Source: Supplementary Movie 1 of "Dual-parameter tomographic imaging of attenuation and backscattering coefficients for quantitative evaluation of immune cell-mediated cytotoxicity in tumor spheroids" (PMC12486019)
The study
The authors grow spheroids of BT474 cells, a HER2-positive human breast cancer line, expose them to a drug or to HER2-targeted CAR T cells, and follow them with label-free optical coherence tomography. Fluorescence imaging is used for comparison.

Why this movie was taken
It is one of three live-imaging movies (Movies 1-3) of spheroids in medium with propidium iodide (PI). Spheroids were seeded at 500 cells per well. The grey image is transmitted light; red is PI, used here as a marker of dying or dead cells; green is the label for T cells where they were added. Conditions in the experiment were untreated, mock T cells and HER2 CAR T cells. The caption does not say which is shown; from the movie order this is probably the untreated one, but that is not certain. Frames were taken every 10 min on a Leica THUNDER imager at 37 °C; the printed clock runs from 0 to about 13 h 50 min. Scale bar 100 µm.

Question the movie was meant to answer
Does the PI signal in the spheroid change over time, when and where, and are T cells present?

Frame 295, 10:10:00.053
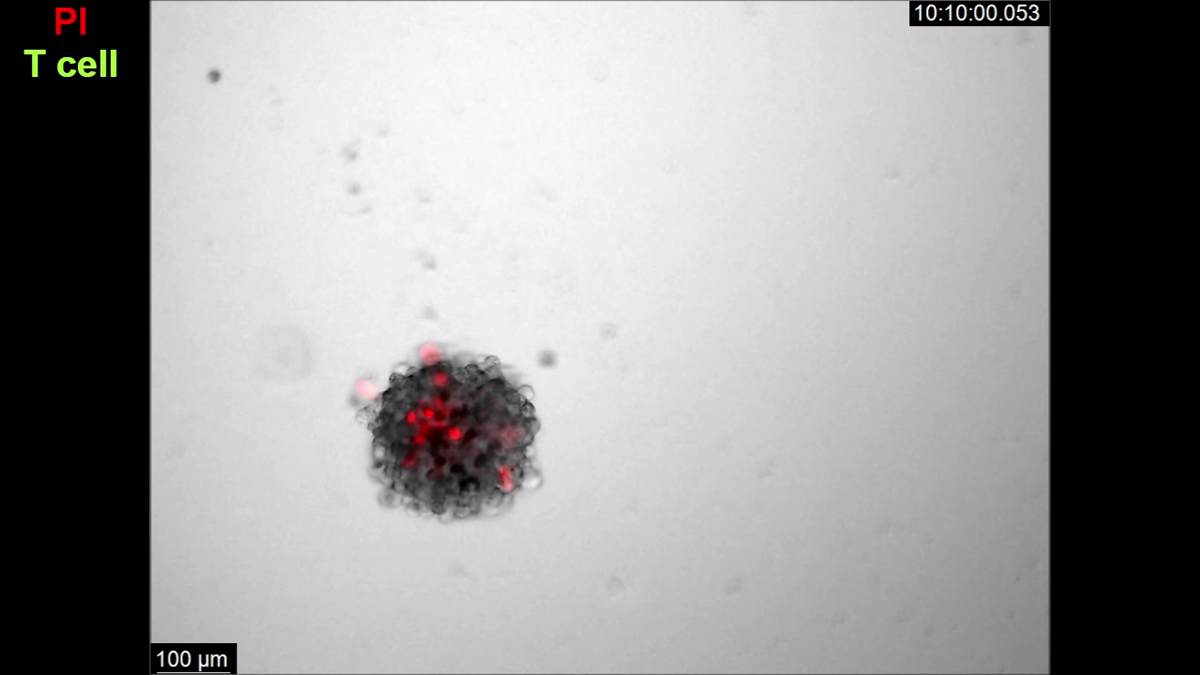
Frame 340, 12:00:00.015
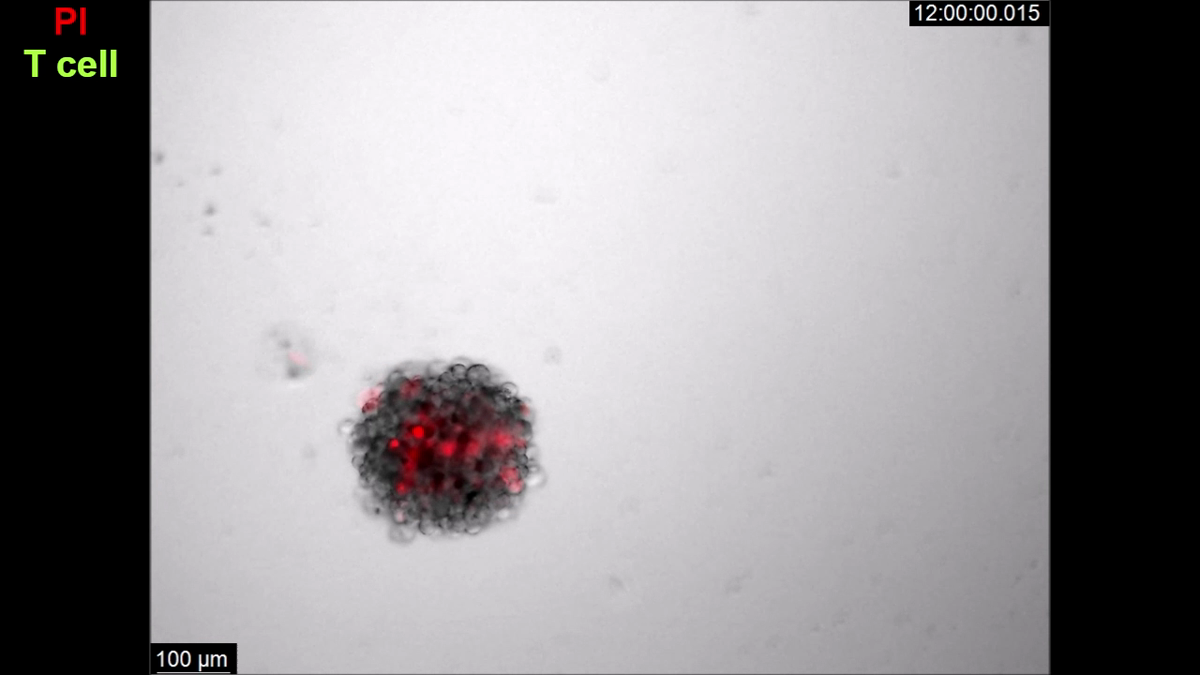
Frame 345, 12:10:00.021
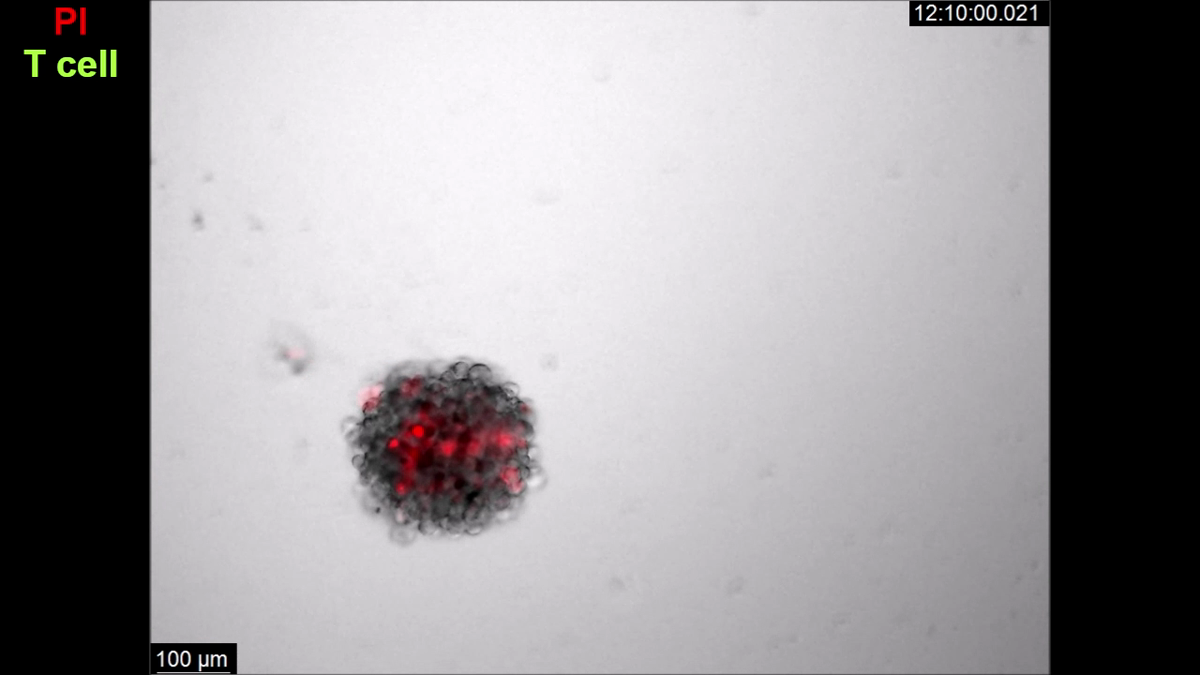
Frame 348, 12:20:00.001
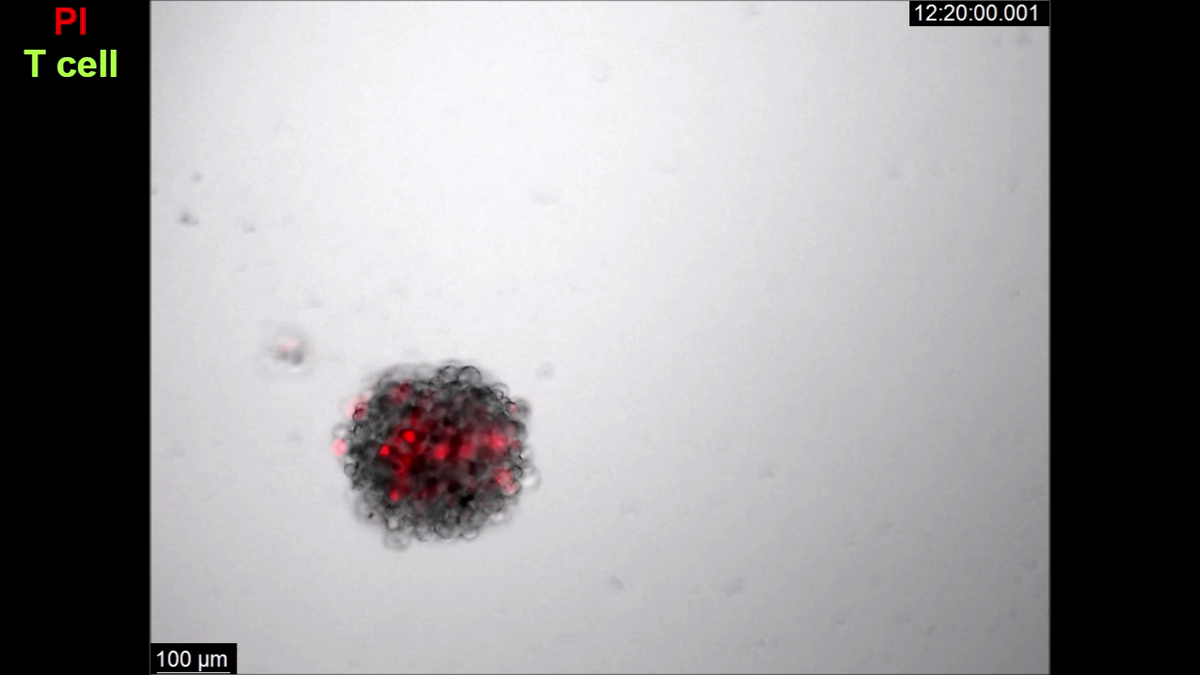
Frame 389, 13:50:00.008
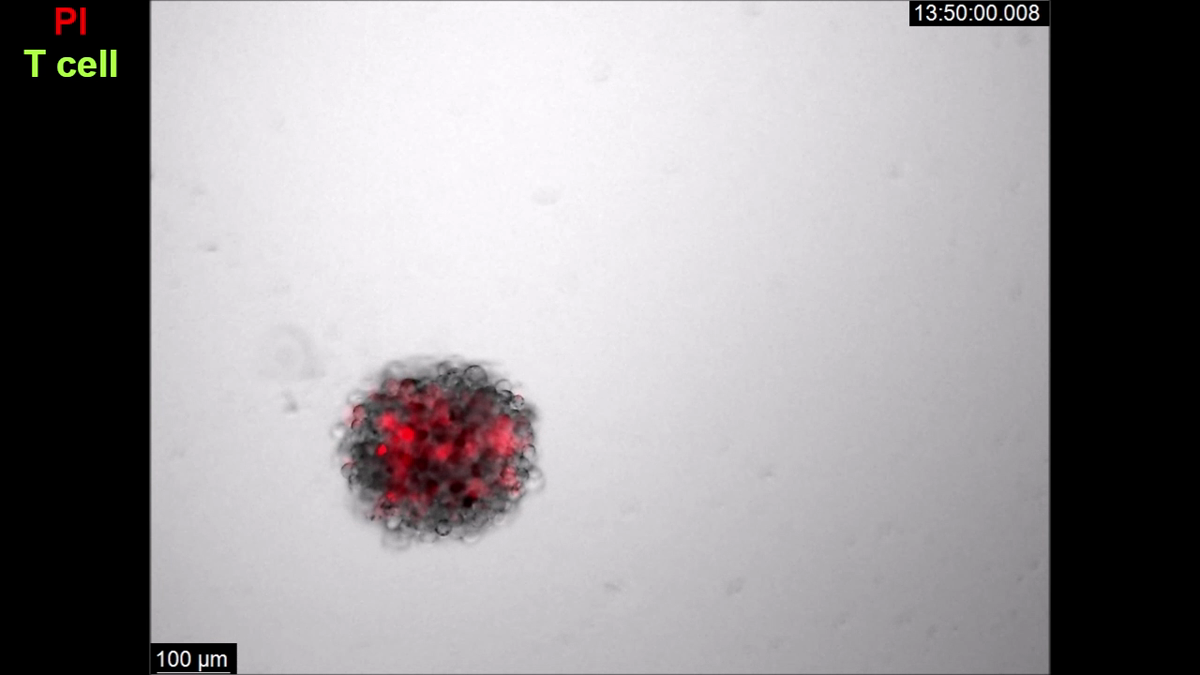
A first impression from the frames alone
PI uptake in an apparently untreated spheroid accelerates after a quiet period of about nine hours. Seen: PI signals accumulate singly until about 9 h. They then appear at separated sites and cover about half of the projection by 13 h 50, with no labelled T cell visible. The spheroid turns little in this phase, so rolling is a poor explanation. Inference: a delayed, accelerating curve fits cumulative damage, a depleted resource or propagation between cells better than constant turnover. Out-of-focus glow and slow dye entry could exaggerate the acceleration. It matters because this death is the background for any CAR T effect.

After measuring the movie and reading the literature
Untreated spheroid takes up death dye faster later
One filmed control tumour spheroid lights up slowly and then faster with a death-marking dye over 14 hours; the paper already plots this baseline rise, and why it happens cannot be told from the movie.

The cause of this rise cannot be tested here: there is one untreated film and no dark, dye-free or end-only-dye arm. What is seen is narrower.

The movie's title card says 'Untreated' and no T cells are visible. In this one spheroid (1 of 1, 84 time points) the dye signal rises, and faster late than early. The first reader's timing is wrong: the signal is flat only from about 1 to 4.5 h, leaves the plateau by 4.7 h and is fourfold by 9 h. A two-slope fit bends at 7.7 h for mean signal or 8.8 h for area, but a smooth quadratic fits the mean nearly as well; the fractional rate peaks at 7-9 h and then falls. The final stained area is 36% or 58%, according to threshold.

Of the increase after 9 h, 69% is smooth glow; resolved foci go from about 7 to 14-17. More cells do stain, but blur exaggerates the speed-up. Rotation is small after 7.5 h, background is nearly constant and nothing saturates. Sharpness falls mildly.

The mock and CAR T films also brighten (2 of 2), without a nine-hour delay. The film's mock rise exceeds the untreated one, the reverse of the paper's n=9 average, so single spheroids vary or display differs. Roughening comes before much of the staining in the untreated film but not in the mock, so I make no claim from its order.

The paper plots the untreated rise: Fig 5G, n=9, climbs smoothly to about 5.8-fold at 12 h, and Fig 5F seems to show this spheroid. The finding is in the source paper, and the average has no quiet period.

What the passages read leave unremarked is a mismatch. Separate untreated spheroids stained at 12 h are about 95% viable, n=5 (Fig 4A,C), and untreated OCT values stay flat. Filmed spheroids sat in 100 uM PI with images every 10 min. A tenth of that slows one bacterium, and light damage depends on dose and wavelength. I infer that assay stress may contribute (about 45%). Against it: end-point dye penetrates poorly, spheroids differ, area is not a death fraction, OCT is equally flat in mock, and the two assays rank mock and untreated differently. Slow dye access and spontaneous death remain live.

The deciding test is sister spheroids kept dark without PI and given the same PI at the end, plus a dark PI arm. As a discovery this scores low; it is at most a caution about the control baseline.

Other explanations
1. Optical or dye-access effect (25%): already dead inner cells (dark bodies at 0 h) reached slowly by PI, plus brighter glow as the spheroid loosens. For: 69% of the late increase is glow; red is central (core 59.6, rim 15.6 at the end); sharpness falls; outline loosens. Against: foci roughly double; isolated new foci; PI-positive detached cells appear.
2. Spontaneous death or handling stress without imaging contribution (20%). For: mock and untreated rise alike in Fig 5G; hypoxic core death is known in spheroids (PMC7140689). Against: Fig 4C 95% viability; flat OCT.
3. Cell-to-cell propagation (<5%), untested: adjacency is explained by blur; separated patches occur; depth is projected.
4. Rolling, display rescaling or saturation as main cause (<3%): little rotation after 7.5 h, near-constant background, no saturation.
5. Depletion, evaporation or chamber drift: not testable; part of assay conditions above.

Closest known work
PMC12486019 (source, opened by passages): same experiment, apparently same spheroid; the rise is plotted. Left over: only the finer timing, the glow/foci split, and the unremarked contrast with Fig 4.
PMC8744335 (opened, passages): BT474 spheroids, EthD-1 at 24 h, untreated viable and round; same cells, end-point, no continuous PI.
PMC7140689 (opened, passages): control spheroids show dead core with Sytox, attributed to possible hypoxia; other cell lines, no matching time course in passages.
PMC5007472 (opened, passages): 10 uM continuous PI impairs bacterial growth; not mammalian spheroids.
PMC4611486 and PMC12738901 (opened, passages): light damage depends on dose and wavelength; no spheroids in continuous PI in passages.
PMC5562680 (opened): no relevant control passage. PMC13206504, PMC8718804: abstracts only.

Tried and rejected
First segmentation picked the black border; a shape analysis lost the spheroid after 7.7 h; both discarded and redone. Rejected as main cause: rolling after 7.5 h, display rescaling, saturation, duplicated frames. Propagation test uninformative. 'Roughening precedes staining' was dropped as a claim: in the mock film roughness rises only after about 7-8 h, long after PI starts, and in the untreated film it is noisy early. Eight searches found no matching mammalian study of high continuous PI in untreated spheroids; not proof of absence. Mock and untreated red were not compared in absolute terms because display scaling may differ; in relative terms mock rises about 30-fold from 1 to 12 h in the film against 8.6-fold for untreated, the reverse of the n=9 ranking in Fig 5G, so single films are poor guides to group size.

